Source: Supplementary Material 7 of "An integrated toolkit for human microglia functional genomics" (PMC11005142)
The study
The authors differentiate human induced pluripotent stem cells into microglia-like cells (iMG) in 20 days, then characterise them with molecular profiling and functional tests.

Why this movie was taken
It belongs to the calcium test. iMG were plated for three days on glass and loaded with Fluo-4 (shown in grey; brighter when intracellular calcium rises). Images were taken every 5 s on a widefield microscope: about 1 min of baseline, then a compound was added and recording continued for at least 5 to 10 min. The paper has two such videos, one with the calcium ionophore calcimycin (A23187, 0.5 mM) and one with ATP (1 µM). The file name in the window reads "PHB ATP calcimycin (11000)"; calcimycin is more likely, but this is not certain. The movie is a screen recording of an image viewer showing one field, so the window frame, buttons and cursor are not data, and playback may not match real time. No clock or scale bar.

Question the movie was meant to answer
Does the Fluo-4 signal in these cells change over the recording, and if so, when and in which cells?

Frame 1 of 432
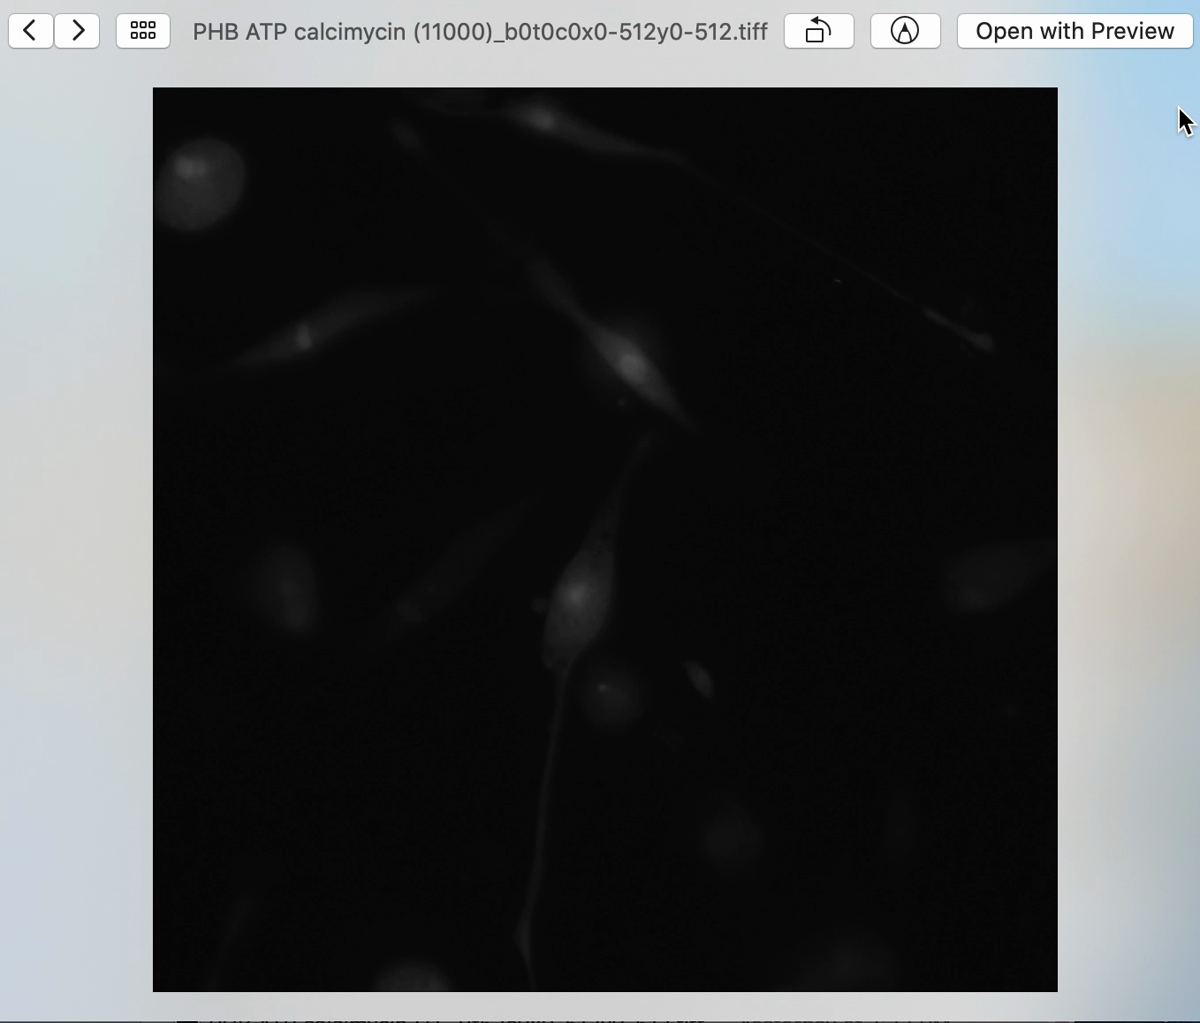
These human iPSC-derived microglia appear to be at rest, holding cytosolic calcium low: Fluo-4 is only faint in every cell. Microglia typically keep cytosolic calcium near 100 nM, against millimolar levels outside and a large store in the endoplasmic reticulum, by pumping it out across the plasma membrane and into the ER. That steep gradient lets calcium act as a fast signal for motility, secretion and phagocytosis.

The experiment tests this gradient in one of two ways. ATP, a damage signal, would act through purinergic receptors: P2Y receptors release ER calcium via IP3, while P2X channels admit it from outside. Calcimycin, the likelier compound here, bypasses receptors and carries calcium across membranes directly, so it should raise Fluo-4 in nearly every loaded cell, showing that the dye can report a rise but not that receptors work.

The culture is sparse and mixed in shape. Several cells are spindle-shaped, some extending long thin processes, while others are rounded, perhaps less spread. Somata outshine processes, and some have a brighter central spot, probably the nuclear region. Because Fluo-4 is single-wavelength, cell thickness, dye loading and focus also shape these differences, so each cell's later change matters more than its brightness now.

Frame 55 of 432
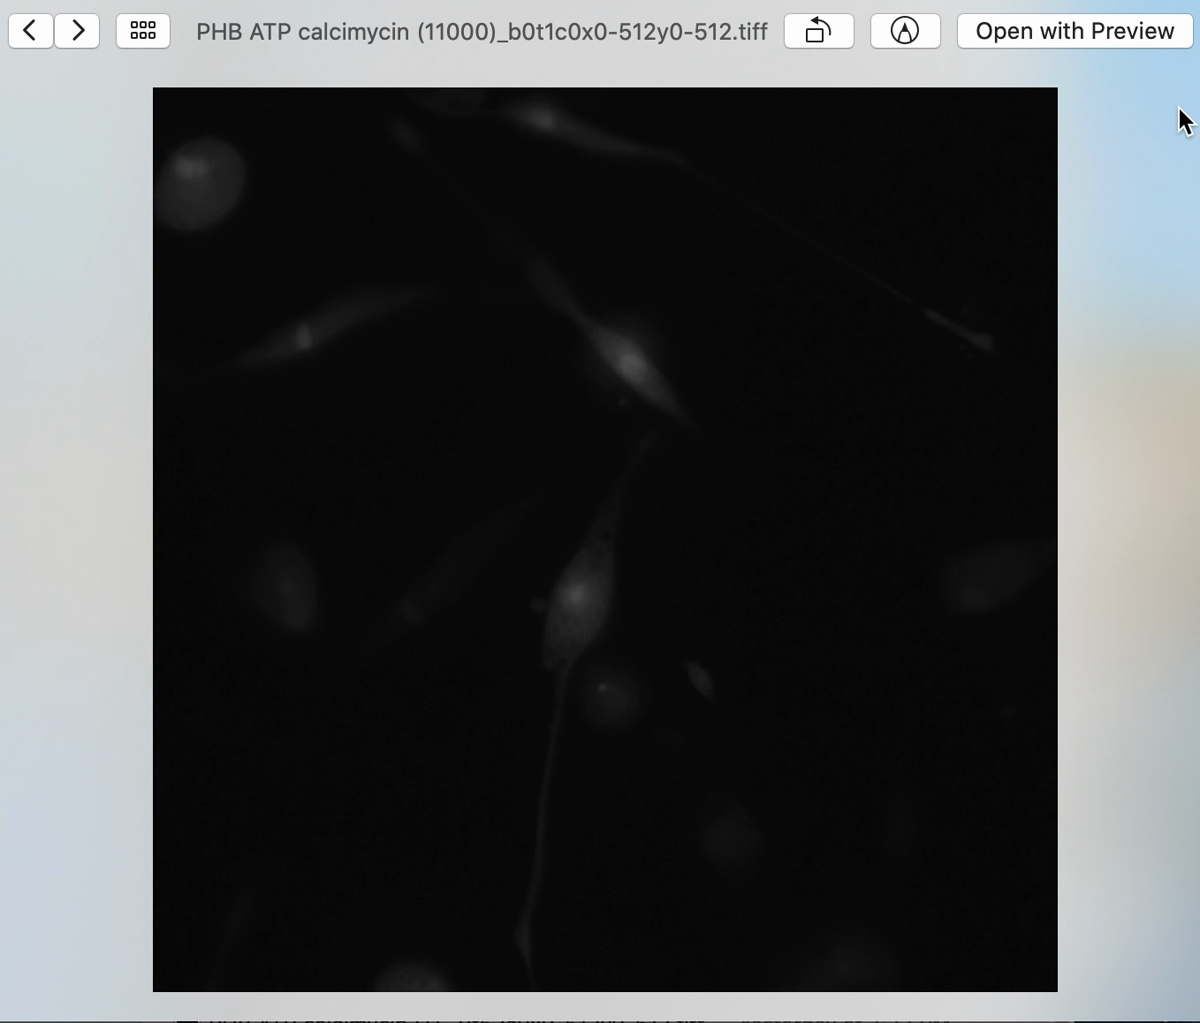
The microglia are still holding cytosolic calcium at its resting level: Fluo-4 stays equally faint in every spindle-shaped and rounded cell, and no soma flashes or passes a wave into its process. Leak into the cytosol and removal by the pumps therefore appear balanced, with no sign yet of a compound acting.

This is weaker evidence of quiet than the playback suggests. The time index in the file name advances only from t0 to t1, so the viewer is probably stepping through single images and this whole stretch spans just two acquisitions, about 5 s apart. Spontaneous calcium transients in microglia are known to be infrequent and can last many seconds, so two samples cannot exclude them. What the pair does provide is a repeatable baseline: the cells keep their position, shape and brightness between the two images, so a later rise in a given cell can be compared with its own resting signal.

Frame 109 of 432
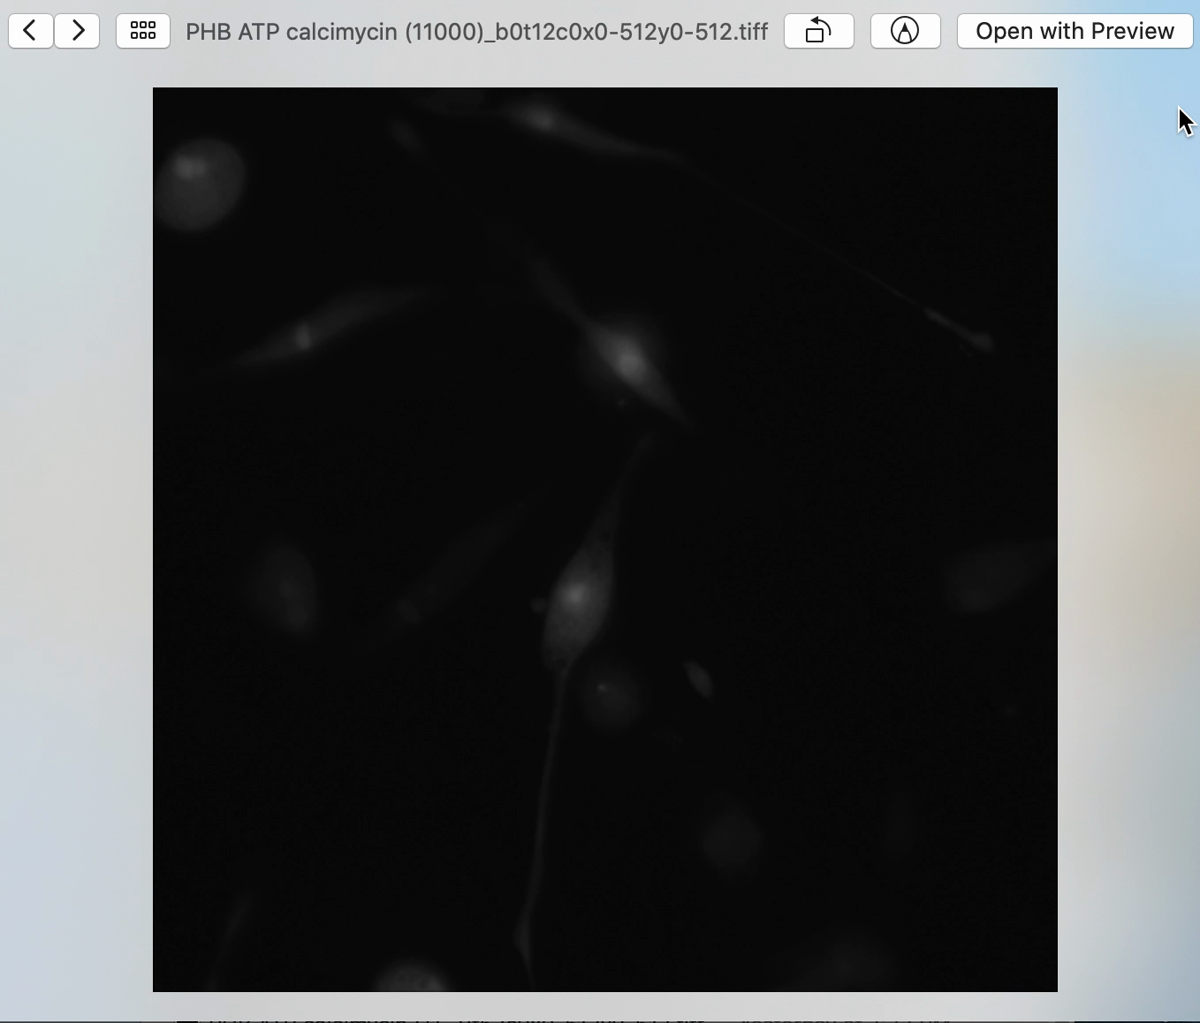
The microglia hold cytosolic calcium low through what is probably the whole baseline minute, but several are not perfectly steady. As the file index runs from t1 to t12, about 55 s at the stated 5 s interval, most rounded and spindle-shaped cells stay within a few per cent of their starting Fluo-4 signal, and no wave enters a process. The cell bodies of the upper-centre cell and the long-process cell instead creep up by about 10 to 15%, and the rounded cell at the lower edge by about 40%. The upper spindle cell wavers, dipping and recovering by roughly a tenth.

The creep is smooth and limited to some cells. It could be a slowly rising calcium level, continued unmasking of the dye, or stress from the excitation light, and nothing here separates these. The wavering cell could be making a small spontaneous calcium change, although a slight movement of its cell body would look similar.

The upper-centre cell also gains a softer glow while its bright centre shifts slightly, so that cell body is probably rounding up or thickening. Nothing yet resembles a field-wide response to a compound.

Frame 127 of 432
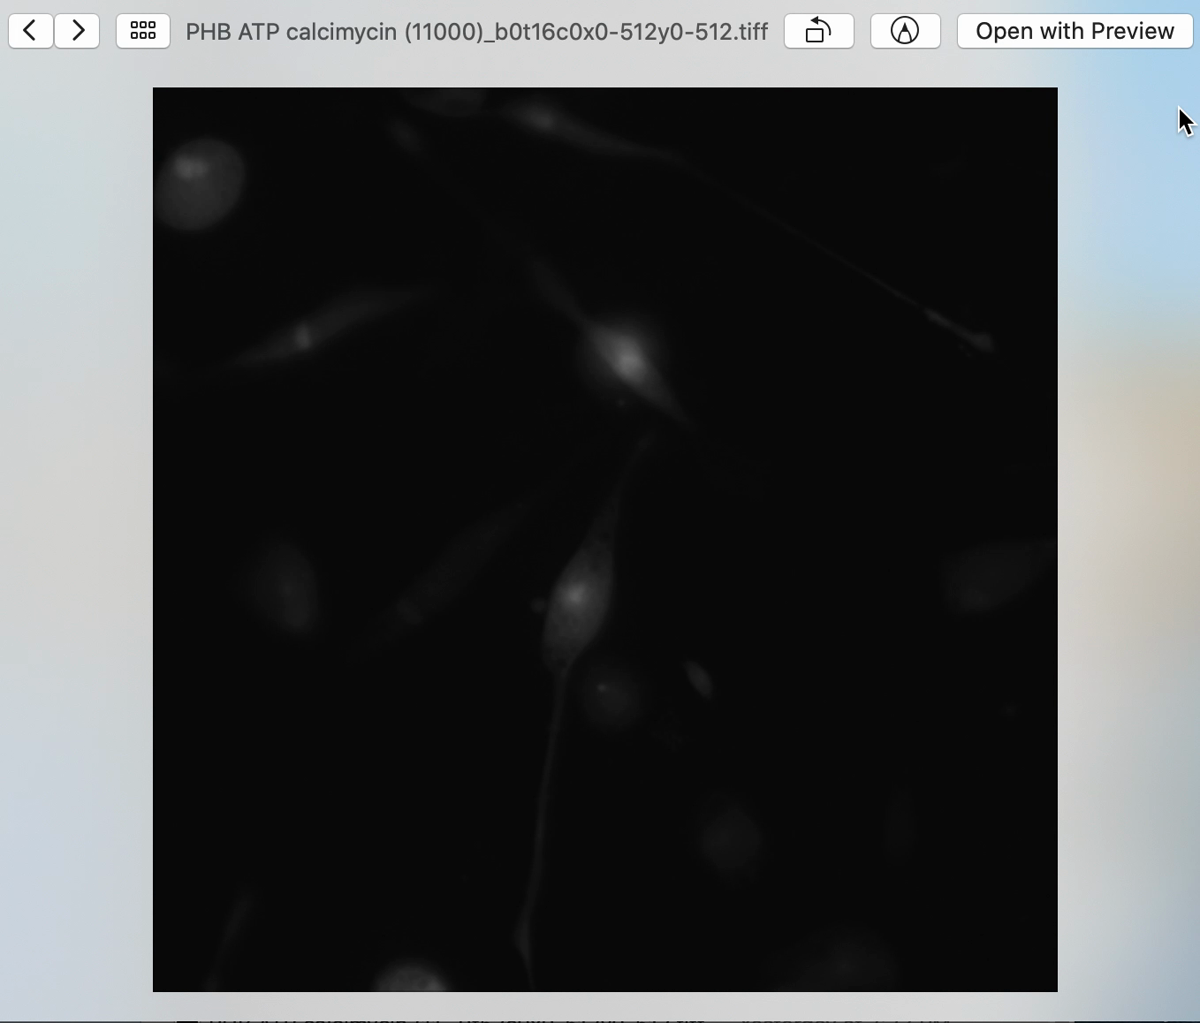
The first microglia begin to raise their cytosolic calcium, about when the compound was due. From t12 to t16, about 60 to 80 s at 5 s per image, Fluo-4 climbs by about a quarter in the upper-centre cell and slightly more in the rounded cell at the lower edge. The dim spindle cell near the centre gains about a fifth, and the rounded corner cell starts up by less than a tenth. The left rounded cell, the right-hand cell and the long-process cell have barely moved.

The cells that rise do not touch one another, so a cause shared through the medium is likely, with cells differing in how soon it reaches them or how well their pumps and buffers resist it. Calcimycin entering the membranes would do this, and so could ATP arriving slowly.

The long process of the upper cell also becomes easier to trace. Thin processes have much membrane for their volume, so an early rise there would fit calcium entry. The upper-centre cell and the lower-edge cell had already been creeping up, so in them the onset is a quickening and not a clean start.

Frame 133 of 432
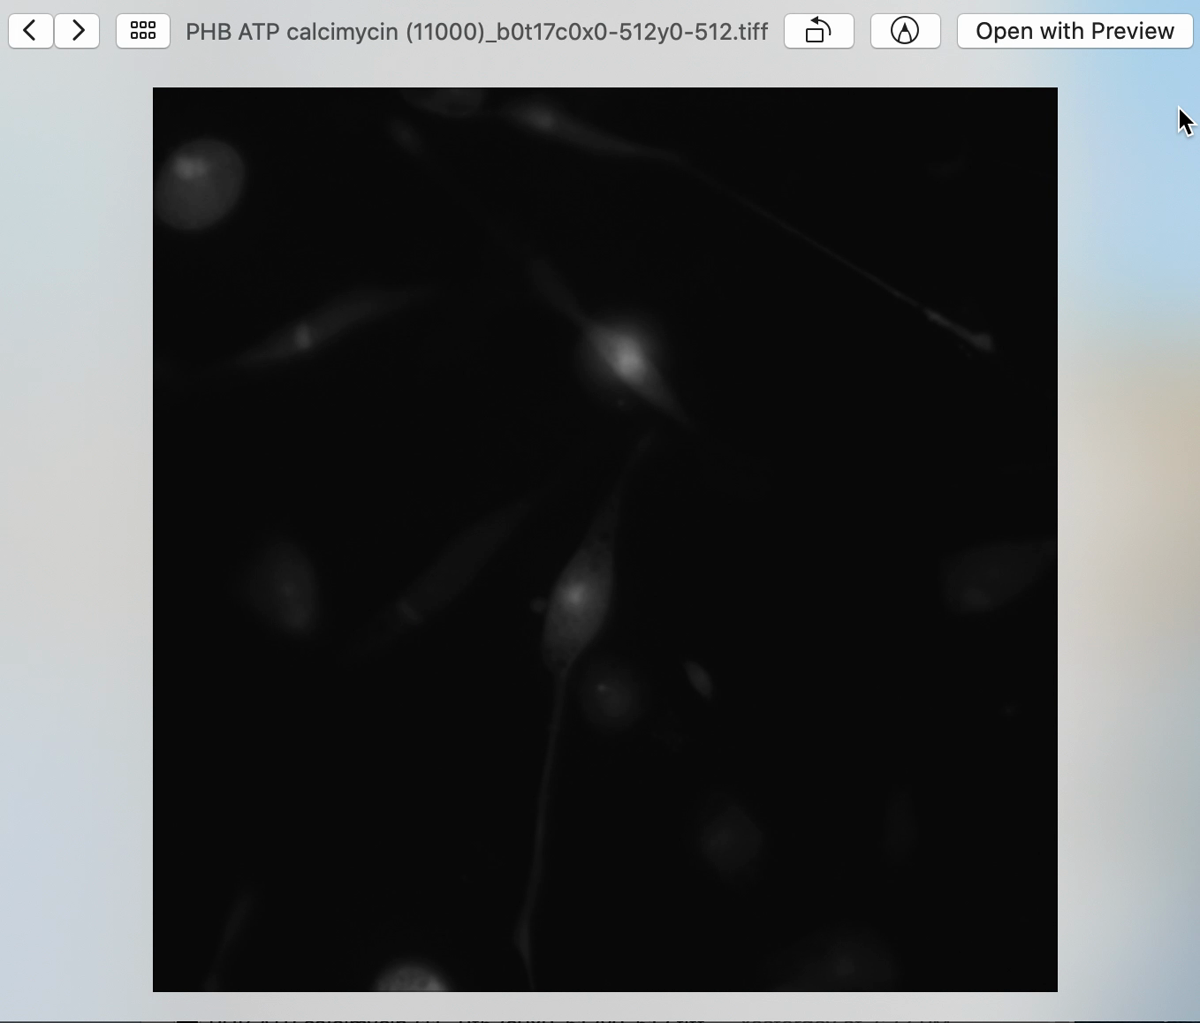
The calcium rise spreads to more microglia and steepens within one acquisition, t16 to t17, about 5 s. Fluo-4 in the dim spindle cell gains about a third, the lower-edge rounded cell almost as much, and the upper-centre and left rounded cells about a fifth. The tip of the upper cell's long process jumps by around 40%, while that cell's body rises by only about a tenth. The long-process cell and the upper-left spindle cell lag, each gaining about 4%.

A thin process tip gaining more than its own cell body fits calcium crossing the plasma membrane, where surface is large for the volume to be filled. Release from stores in the process could also do it, because one image step is too coarse to show where the rise began.

At roughly 85 s, shortly after the nominal baseline minute, unconnected cells respond within a few seconds of each other. This looks like a compound reaching the field, with each cell's pumps giving way at a slightly different moment.

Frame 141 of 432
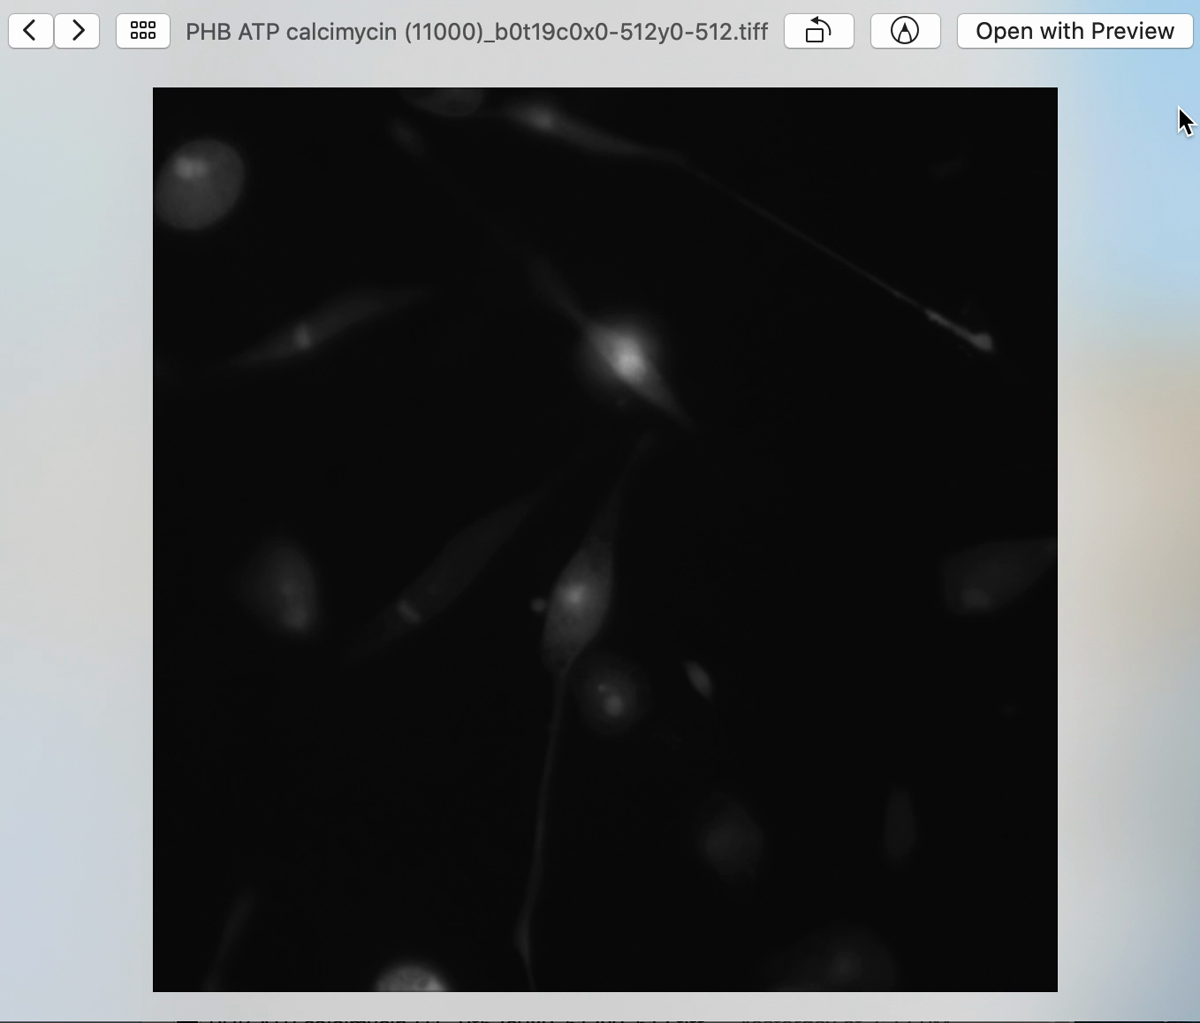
Nearly all the microglia now raise their cytosolic calcium together, the steepest change so far. Between t17 and t19, about 85 to 95 s at the stated interval, Fluo-4 gains about 80% in the left rounded cell and in the process tip of the upper cell, about 50% in the dim spindle cell, and about 30% in the upper-centre cell. The rounded cell beside the long-process cell nearly doubles and shows a new bright central spot, perhaps its nucleus filling with calcium. The long-process cell gains about a fifth, the rounded corner cell slightly less, and the upper-left spindle cell about a tenth.

Cells that do not touch rarely start spontaneous transients together, so the compound is the likely cause. Calcimycin would carry calcium across plasma and ER membranes at once. ATP could also open this way, and human iPSC-derived microglia respond to the fluid shear of an addition too, though modestly (PMC12424127).

The image softens slightly and a faint veil appears over the field, but cell outlines stay put and the cells brighten by very different amounts, so focus alone cannot account for it.

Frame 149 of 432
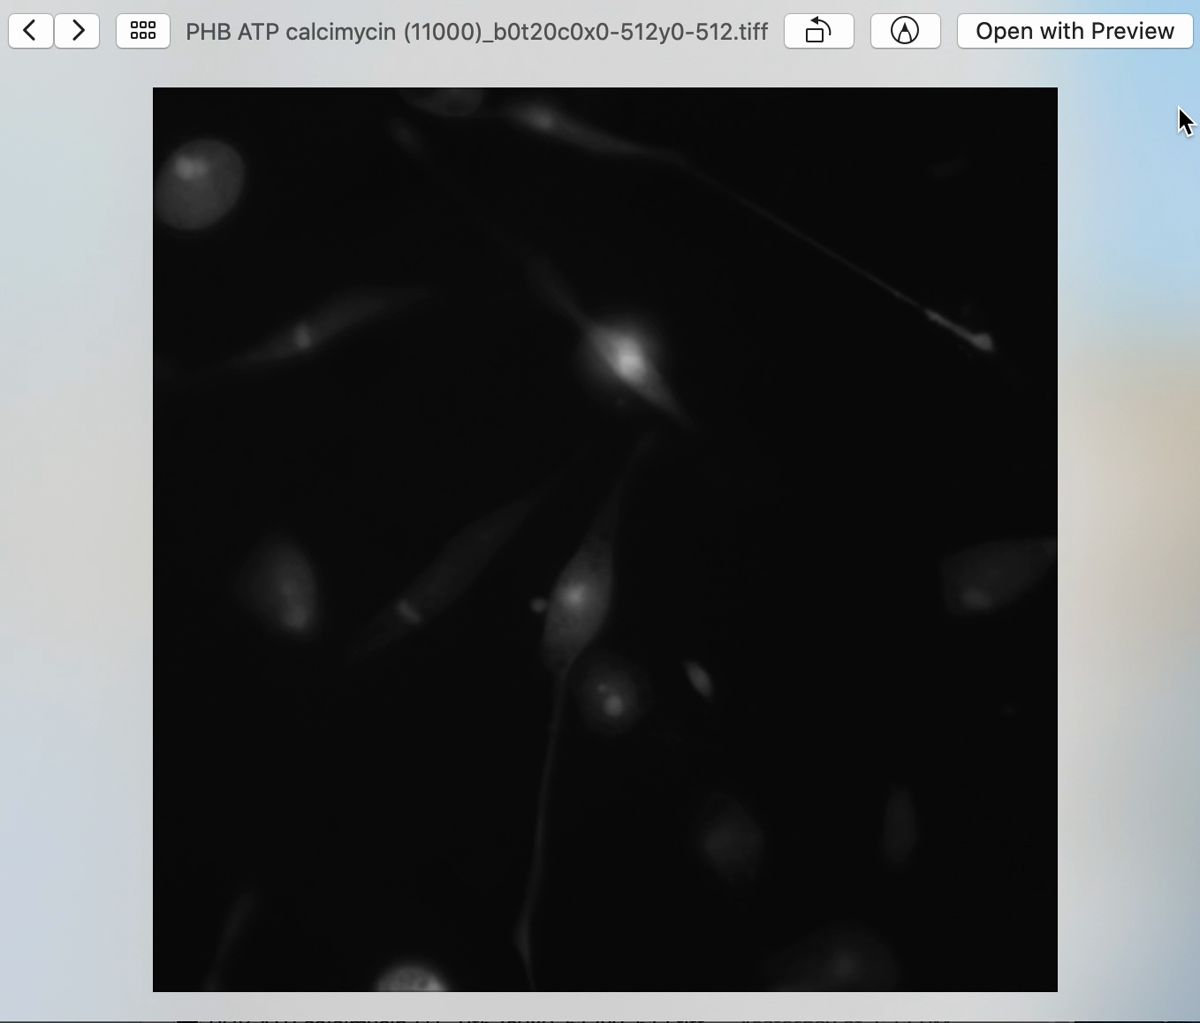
The microglia keep loading calcium, though the pace now differs between cells. Over one acquisition, t19 to t20 (about 5 s), Fluo-4 rises by a further quarter in the left rounded cell, a fifth in the dim spindle cell, and about a tenth in the upper-left spindle and long-process cells. The upper-centre cell, among the first to start, slows to about 7%, and the upper spindle cell body adds about 3%.

The order makes the response look like a wave of thresholds and not one flash: cells that began early are slowing while later ones catch up. Pumps and buffers that work harder as calcium climbs would slow the early cells. Gradual arrival of the compound, or gradual entry of ionophore into membranes, would stagger the starts.

No cell falls back. A brief receptor-driven spike would be expected to begin declining soon, but only seconds have passed since the steep rise, so ATP is not excluded.

